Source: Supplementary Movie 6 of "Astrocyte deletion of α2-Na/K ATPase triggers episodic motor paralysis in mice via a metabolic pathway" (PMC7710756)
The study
Mutations of the ion pump α2-Na/K ATPase cause familial hemiplegic migraine. The authors delete the pump in astrocytes of mice (mGFAP-Cre, floxed allele) and study behaviour, cortical activity and metabolism.

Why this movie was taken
Unanesthetized, head-fixed mice with a transparent window over the intact skull were imaged repeatedly in 90-min sessions (about P27-P62), without any applied stimulus. This is one recording, from a conditional knockout (genotype inferred from the text). Left: intrinsic optical signal map of total hemoglobin (Tot. Hgb), a blood-volume signal, masked to the brain; colour bar is change in µM (red increase, blue decrease, white none). The window spans olfactory bulbs to superior colliculus; frame orientation is not stated. Right: EEG from a screw over the right hemisphere, in volts, drawn progressively. Playback is 10x real time; imaging data were resampled to 1 Hz. The EEG axis runs 0 to 6 x 10^6, labelled ms, but EEG was sampled at 10,000 Hz, so these may be sample numbers (about 600 s). No scale bar.

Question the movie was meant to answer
Does cortical total hemoglobin change without a stimulus, where and how over time, and does the right-hemisphere EEG change too?

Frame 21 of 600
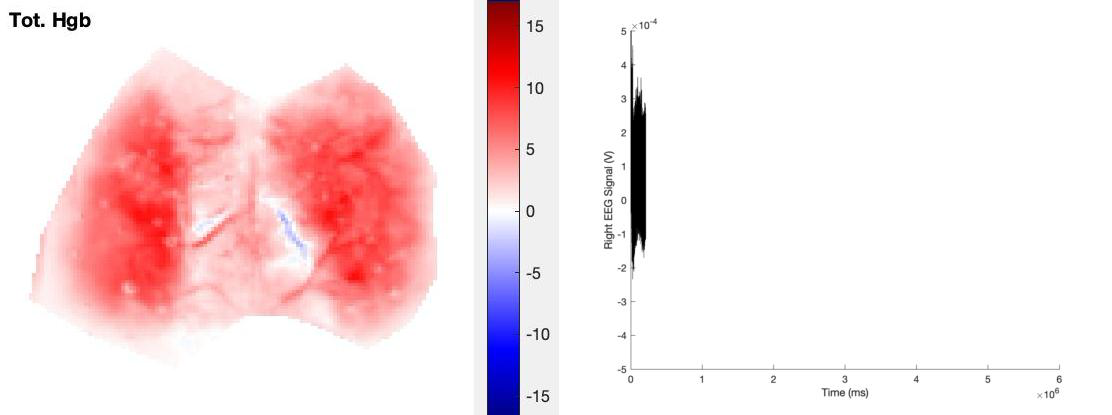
A slow wave of vessel dilation is sweeping each hemisphere of an awake mouse's dorsal cortex, seen through the intact skull. Normally, firing neurons release potassium and glutamate. Astrocytes help clear both, with α2-Na/K ATPase pumping in potassium and maintaining the sodium gradient that drives glutamate uptake. This mouse probably lacks the astrocytic pump. In other work, a loss-of-function mutation in it lowers the threshold for, and speeds up, cortical spreading depression (PMC3121757), a creeping wave of near-complete depolarization that silences neurons and strongly alters vessel calibre. Total hemoglobin reports the vessels' response, not the depolarization itself.

The event is already under way when recording starts. One hemisphere is flooded at one end, up to about 9 µM above reference, and a curved front carries the flush toward its opposite end over the next 20 s. In the other hemisphere a front sets out near the lateral edge within about 5 s and is roughly two-thirds of the way to the midline by 21 s, at a nearly constant 6 mm/min or so if the window is 9–10 mm wide. Blood volume rises by some 4 µM in about 5 s as the front arrives and stays high behind it. Just ahead of the first hemisphere's front, blood volume drops by nearly 2 µM; the low strip beside the midline is part of this moving leading edge. In other work, brief hypoperfusion can precede the dilation of spreading depolarization (PMC3610342).

Narrow, slow, directed fronts fit spreading depolarization much better than arousal, movement or blood pressure, which would act everywhere together. The fronts run separately, and neither is seen crossing the midline, so the second probably has its own focus, perhaps outside the window. The right EEG's dense, roughly 400 µV trace may be largely electrical noise, so it cannot show whether neurons there are silent.

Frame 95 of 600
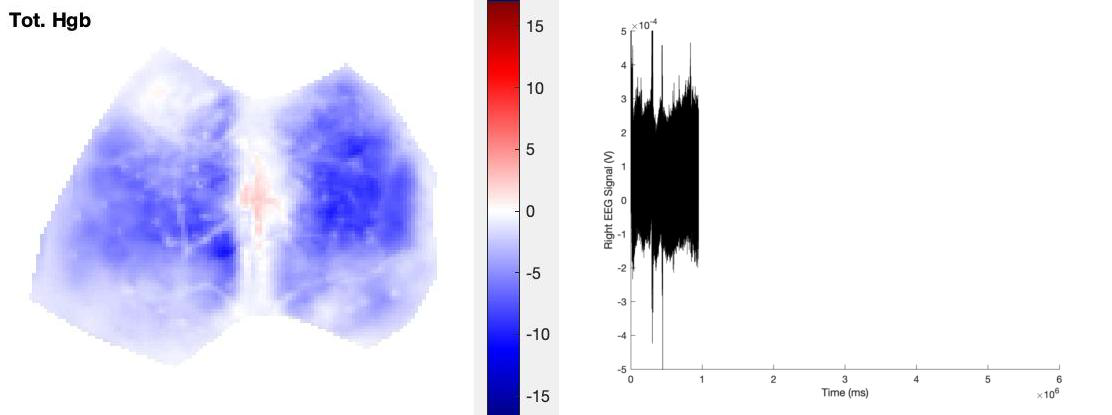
Cortical vessels complete the passing flush and then empty, the dilation-then-depletion sequence expected behind a spreading depolarization; in other work, hyperemia is followed by oligemia (PMC11505892). The later hemisphere's front reaches the midline by about 30–35 s and stops there, leaving that side 7–9 µM above reference. The hemisphere invaded first is already losing blood from about 20 s.

The fall below reference starts at about 45 s beside the midline in that first hemisphere, around the low strip, where the front faded without flushing the tissue much. A second low patch appears by about 55–60 s at its far lateral edge, within the end flooded when recording began. Most of that hemisphere follows by about 70 s and the other some 15 s later, with one end, which also filled late, holding out until near zero at 95 s. Central cortex is by then 6–8 µM below reference, while the midline, probably the venous sinus, stays slightly high. The hemisphere lag thus repeats the lag of the fronts. Arterioles are probably constricting after the depolarization, although no marker here reports their tone.

The right EEG shows two brief, large deflections near 30 and 45 s. Each coincides within 1–2 s with an abrupt jump of the signal across the window, strongest at one lateral edge, so movement is the likelier cause. Otherwise few spikes rise above the dense trace, which widens slightly from about 75 s. That would fit depressed activity, but probable noise in the trace prevents a firm reading.

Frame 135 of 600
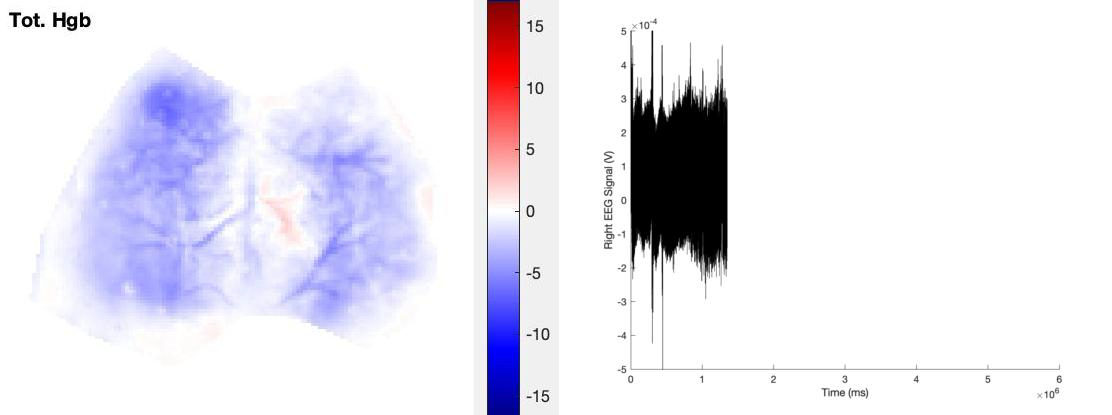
Blood volume reaches its lowest point and then recovers, in an order that follows the earlier wave. In the hemisphere invaded first, the trough moves from about 85 s at the end flooded first to about 108 s toward the opposite end. In the other, most of the cortex bottoms out at about 100–110 s, and the end that had held out darkens until about 120 s, remaining the lowest patch. Troughs come roughly 70–100 s after the front passed, though within a hemisphere the local order is only loosely kept. Central cortex recovers from about 6–8 µM below reference to about 2–4 µM below by 135 s. The timing fits vessels constricting and then relaxing after a spreading depolarization, rather than a fresh disturbance.

Tissue beside the midline of the first hemisphere, the first to empty, is also the first to refill, and is slightly above reference by about 103–124 s. Surface vessels that stood out as less depleted than the surrounding cortex are now more depleted than it. Arterioles and capillaries probably regain blood first, while the larger draining veins lag passively; persistent constriction of surface arteries is an alternative.

The right EEG keeps its wider dense trace, with brief spikes near 103 and 128 s. Spikes show that the electrode still picks up signal, but they could be neuronal or movement, and do not exclude depression of the cortex beneath it.

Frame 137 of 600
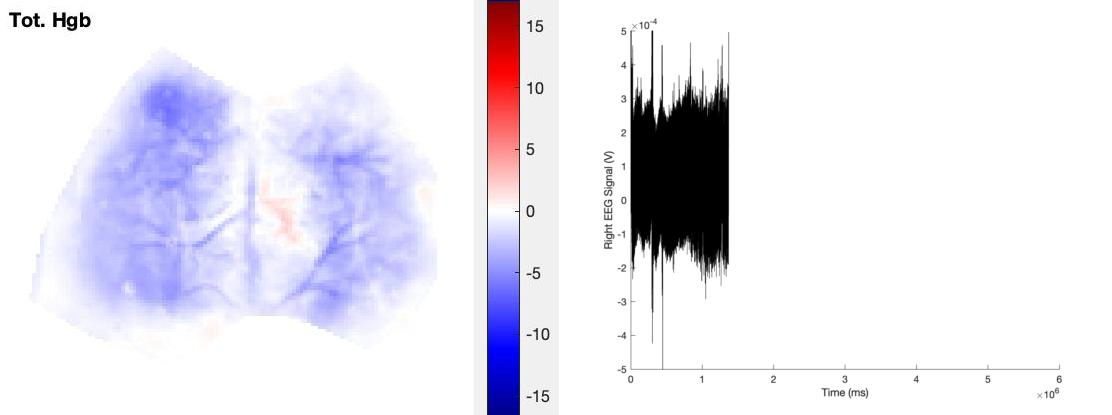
The right-hemisphere EEG produces a brief, large upward deflection at about 137 s, reaching nearly 500 µV, the largest since the events near 30 and 45 s. Unlike those, it has no matching downward swing so far, though the trace ends here. It could be synchronous neuronal firing, which impaired potassium and glutamate clearance could promote, or a muscle or movement artefact; one electrode cannot tell these apart.

Blood volume does not visibly respond. Both hemispheres keep their mild deficit, with the same lowest patch and depleted surface vessels. That does not rule out a neuronal origin: in other awake-mouse work, arterioles dilate about a second after neurons fire and blood volume peaks later still. A local rise over the next few seconds would favour neuronal discharge, although movement itself also changes cortical blood volume. The vessels' slow recovery was already under way, so this spike did not start it.

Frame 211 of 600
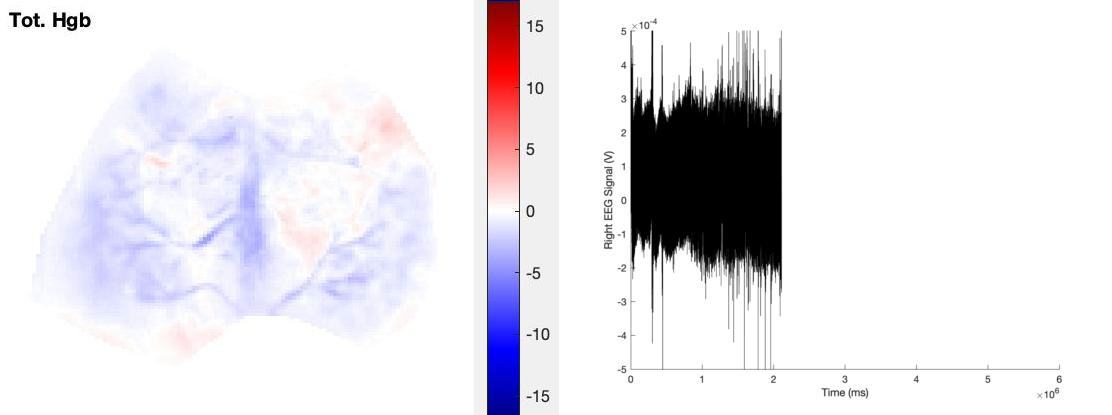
Cortical vessels keep refilling slowly after the wave, while large brief deflections punctuate the right-hemisphere EEG. The spike at 137 s opens a cluster: deflections recur every several seconds to about 180 s and more sparsely to 211 s, several running off the ±500 µV axis. They were much rarer in the first two minutes, so neurons recovering from spreading depression, without efficient potassium and glutamate clearance, could be firing in synchrony. However, large deflections tend to be followed within a few seconds by abrupt, window-wide jumps in the blood-volume signal, which favours bouts of movement for at least some.

Much of lateral cortex climbs from about 2–4 µM below reference to within 0.5–2 µM of it, including the end that lagged. Central territories in both hemispheres approach reference, and one lateral patch in the first-recovering hemisphere overshoots by about 1 µM. No sustained surge and no new front accompany the cluster, so any coupled vascular response is weak, local or too brief to resolve here.

The midline, slightly high during the fall, is now among the most depleted regions, about 2 µM below reference, along with the surface vessels. That supports large veins lagging behind the arterioles and capillaries.

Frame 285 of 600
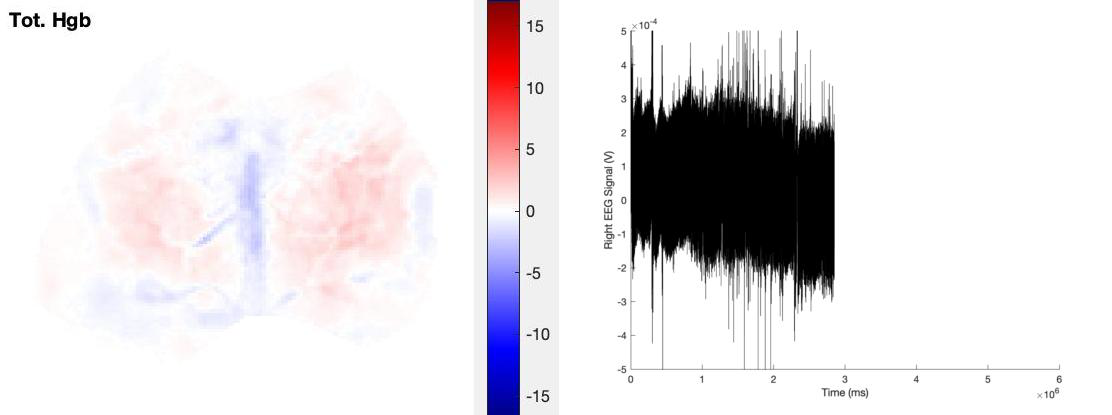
Lateral cortical vessels refill past reference, but in steps, as the aftermath of the wave fades. Blood volume rises in both hemispheres by about 223 s, slips back by 248 s, then climbs to roughly 1–2 µM above reference in broad, near-mirrored territories by 285 s. The hemisphere that recovered first stays slightly fuller. No new front crosses either hemisphere, so this bilateral waxing and waning over tens of seconds suggests arterioles following fluctuating arousal, movement or spontaneous activity. The midline and an adjoining surface vessel stay depleted by about 1.5–2 µM while most other vessels fade toward reference, consistent with draining veins lagging.

Around 229–236 s, a burst of large EEG deflections ends in a brief narrowing, after which the trace resumes at a more negative baseline, about 30–40 µV lower, with similar width. Its upper edge had already been drifting down since about 170 s. The blood-volume signal jumps across the whole window at 232–235 s, so movement probably accompanies the burst; the offset may be an electrode shift. With no vascular front at this time, nothing points to a second spreading depolarization.

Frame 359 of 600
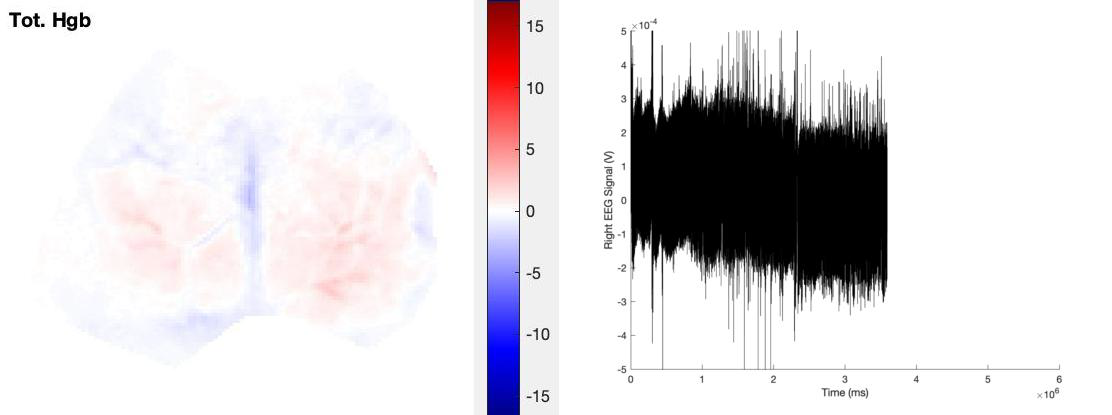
Cortical vessels have stopped their large swing and now fluctuate gently around or just above reference. Central lateral cortex stays about 1–2 µM high in both hemispheres until about 325 s, falls toward reference by 334 s while the midline and both ends of the window drop below it, partly refills by 340–347 s, and dips again near 353 s. Because both hemispheres and the midline dip together, shared arousal, movement or blood pressure is more likely than a new spreading wave. Central cortex keeps more blood than the ends throughout, so local vessel tone probably contributes too.

The midline approaches reference at 310 and 347 s and sinks again at 334 and 359 s, so slow venous lag alone does not explain its deficit. Branching surface vessels in the fuller hemisphere at times hold more extra blood than surrounding cortex, from either arterial dilation or late venous refilling.

From about 305 s, the right EEG spikes every few seconds, mostly to 300–350 µV, through both the fall and the refill, so no simple coupling appears. Its shifted baseline persists for two minutes, favouring an electrode change.

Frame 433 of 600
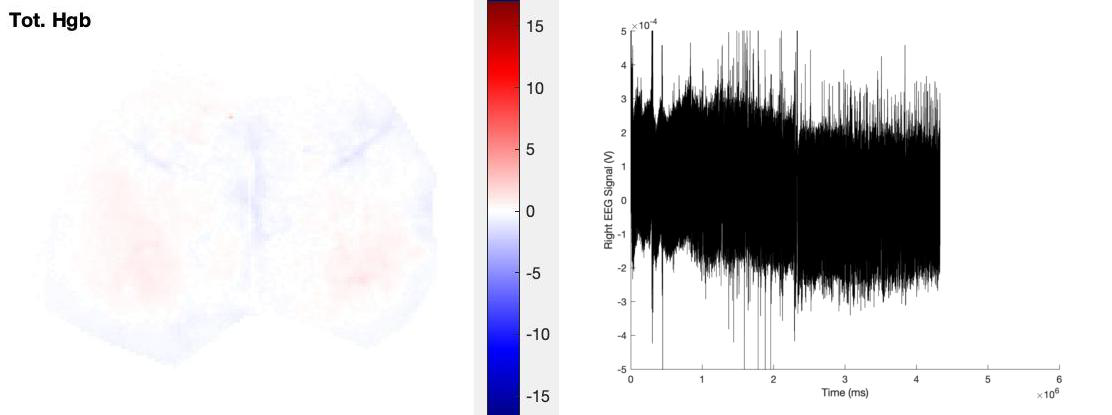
Cortical blood volume is settling toward reference, with no new large swing. Both hemispheres slowly lose their 1–2 µM excess, first near the midline by about 384 s, leaving weak lateral patches of about 0.5 µM by 433 s. The midline deficit and the extra blood in branching surface vessels fade too, so arteriolar tone and venous volume are probably re-equilibrating together. The excess that followed the wave's depletion has thus lasted two to three minutes. The previously fuller hemisphere now keeps the smaller patch, though the difference is small. Mirrored vessel-like strips toward one end of the window stay slightly depleted, suggesting paired veins or arteries.

After a deflection of about 450 µV near 384 s, the right EEG has few spikes until about 400 s, then many of about 300–350 µV. Blood volume keeps falling as they become frequent. These events therefore recruit no visible vascular surge; small neuronal discharges or movement artefacts remain possible, and no new spreading wave appears.

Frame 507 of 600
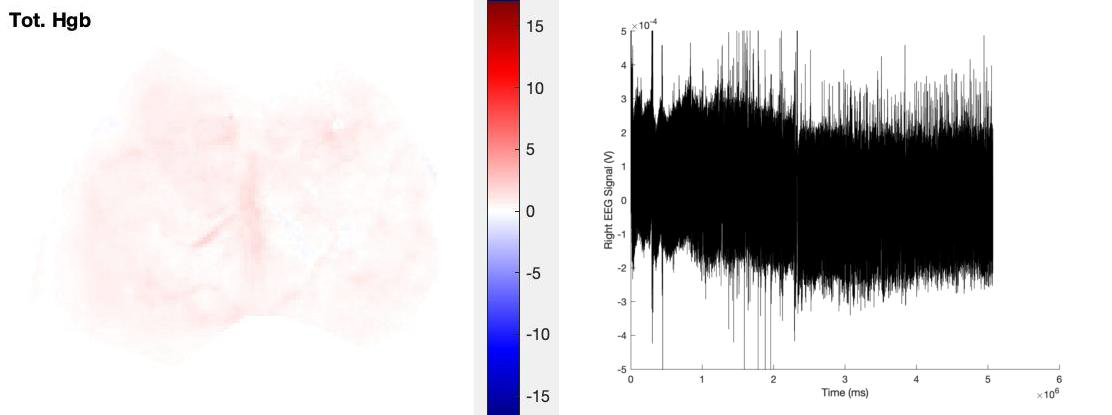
Cortical vessels resume small, bilateral filling cycles rather than simply settling. Both hemispheres step up together to about 1 µM above reference at 458 s, within about a second, fall back by 482 s, then rise more weakly near 495 and 507 s, dipping centrally between. A simultaneous step across the window, without a front, fits movement, arousal or blood pressure and is quite unlike the directed fronts that opened the recording.

The midline is still near reference when cortex peaks at 458 s, but it and a neighbouring branch stay full at 470 s as cortex empties. By 507 s they again hold the most extra blood, about 1 µM. That revives the case for a sinus and tributary filling late as blood drains through. Cortex beside the midline dips first in the hemisphere that led before, then in its partner, so a slight local lead persists.

Right EEG spikes stay frequent through both rise and fall, but none stands out at the 458 s step. The largest, nearly 500 µV near 494 s, falls close to the second rise, but the order is unresolved and movement could cause both.

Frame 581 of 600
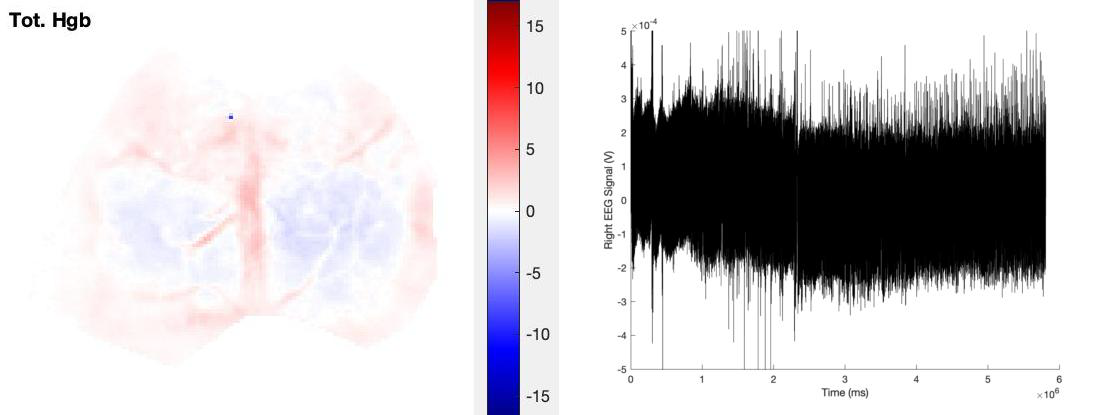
Central cortex in both hemispheres now empties, partly refills and empties again, while the tissue around it keeps its blood. The hemisphere that led before dips first, slightly below reference by 532 s. By 544 s both central territories are low by about 0.5–1 µM; they return close to reference by 569 s and are low again by 581 s. The ends and lateral edges of the window mostly stay above reference, so a common fall in blood pressure cannot be the whole cause. Arterioles there are probably constricting or losing local drive, with bilateral inputs such as arousal pacing both sides. These dips are shallow, mirrored and without a moving front, so they do not look like another spreading depolarization.

The midline and neighbouring branch stay about 1–2 µM high, up to 3 µM in places, through both dips, so my late-filling explanation is too simple; sustained venous distension is possible.

The right EEG spikes grow taller, with several near or above 450 µV after about 555 s. Some overlap the refill, but spiking continues into the next fall, so neuronal discharge and movement remain unresolved.

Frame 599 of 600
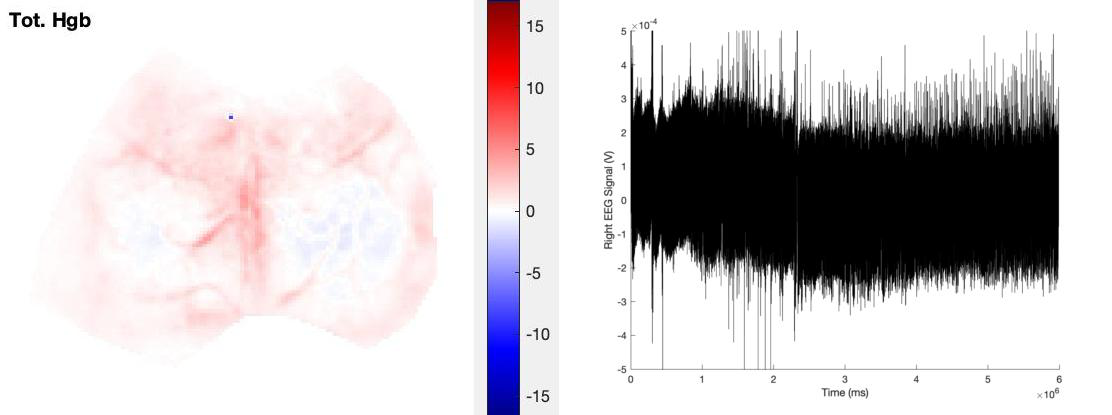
Cortical arterioles now probably modulate blood volume quickly, on top of a longer-lasting central deficit of less than 1 µM. Both central territories partly refill by about 586 s, empty again by 590–593 s, and return close to reference by 599 s, with one hemisphere keeping the larger remnant. Surrounding tissue rises and falls with them but stays mostly above reference, so a shared influence such as arousal, movement or blood pressure probably adds to lower local tone or drive. The two hemispheres fluctuate almost identically and without lag. The intervals vary from under 10 to nearly 20 s, so a regular vasomotion rhythm is not established. The midline and its branch remain distended, at about 2–3.5 µM.

A right EEG spike near 500 µV at about 592 s precedes the last refill by a few seconds, which fits neurovascular coupling or movement equally well. Over the recording, cortical blood volume clearly changed without a stimulus, most strongly in the first two minutes. Travelling fronts of dilation in both hemispheres, then depletion, fit spreading depolarization; the later small, synchronous fluctuations do not. The depolarization itself was not recorded.

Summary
Cortical neurons release potassium and glutamate, and astrocytes help clear both, partly through α2-Na/K ATPase. This mouse probably lacks the astrocytic pump. Total hemoglobin reports blood volume, which follows arteriolar tone, venous filling and systemic influences.

The recording opens during a vascular wave. In one hemisphere a front of extra blood runs from one end toward the other during the first 20 s or so; in the other, a front starts near the lateral edge by about 5 s and reaches the midline by 30–35 s, at roughly 6 mm/min if the window is 9–10 mm wide. The flush brings cortex 7–9 µM above reference. Vessels then empty to about 6–8 µM below, starting beside the midline at about 45 s and reaching the second hemisphere some 15 s after the first. Troughs come about 70–100 s after the front. Blood volume recovers by about 220 s and overshoots by 1–2 µM at 285 s while midline vessels stay depleted. Later fluctuations are about 1 µM and bilateral. After 530 s central cortex repeatedly dips as the midline stays full.

Large right EEG deflections occur near 30 and 45 s, cluster at 137–180 s and recur near 230 s, where the baseline shifts; smaller spikes are frequent after 400 s.

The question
The movie largely answers the question. Cortical total hemoglobin changes without an applied stimulus, as a travelling event: fronts are in progress by frame 21, deep depletion is reached at 95, recovery is under way at 135–211, and small synchronous fluctuations continue to 599. Slow, directed fronts with a brief leading dip, a flush and a long depletion fit cortical spreading depression, whose vascular phases in other work are hypoperfusion, hyperemia and oligemia (PMC11505892). In a companion recording with a neuronal calcium reporter, a similar flush travels with a calcium wave and is followed by depletion. In this recording depolarization itself is inferred.

The right EEG changes too, but does not prove silencing. Spikes are few in the first two minutes, which fits depression, yet the dense trace probably contains noise. Early large deflections tend to coincide with window-wide jumps in the image, so some are probably movement. One recording without a control cannot attribute the wave to pump loss.

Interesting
First, both hemispheres carry fronts at once, on different paths, and neither is seen crossing the midline. In another mutant (Scn1a-deficient), spontaneous events were always unilateral, whereas in Kcnq2 knockouts most were bilateral (PMC10445687). Two foci, or one trigger acting on both sides, are possible. Confidence is high for two fronts and low for their origin, which lies before or outside the recording. Calcium and DC potential in both hemispheres from before onset would test it.

Second, the first front faded beside the midline: that tissue hardly flushed, emptied first, fell about 4 µM by 70 s and refilled first. Stronger initial constriction, or a wave that stopped there, could explain this. Confidence is moderate for the pattern and low for the cause. Local arteriole diameter with calcium imaging would separate them.

Third, midline vessels often opposed cortex: depleted at 285, distended at 599, while central cortex dipped after 530 s. Venous lag, sustained venous distension and systemic pressure remain possible. The pattern is clear; its cause is not. Two-photon vessel diameters with blood pressure, pupil and muscle monitoring, and control littermates, would test it and whether EEG spikes are movement.

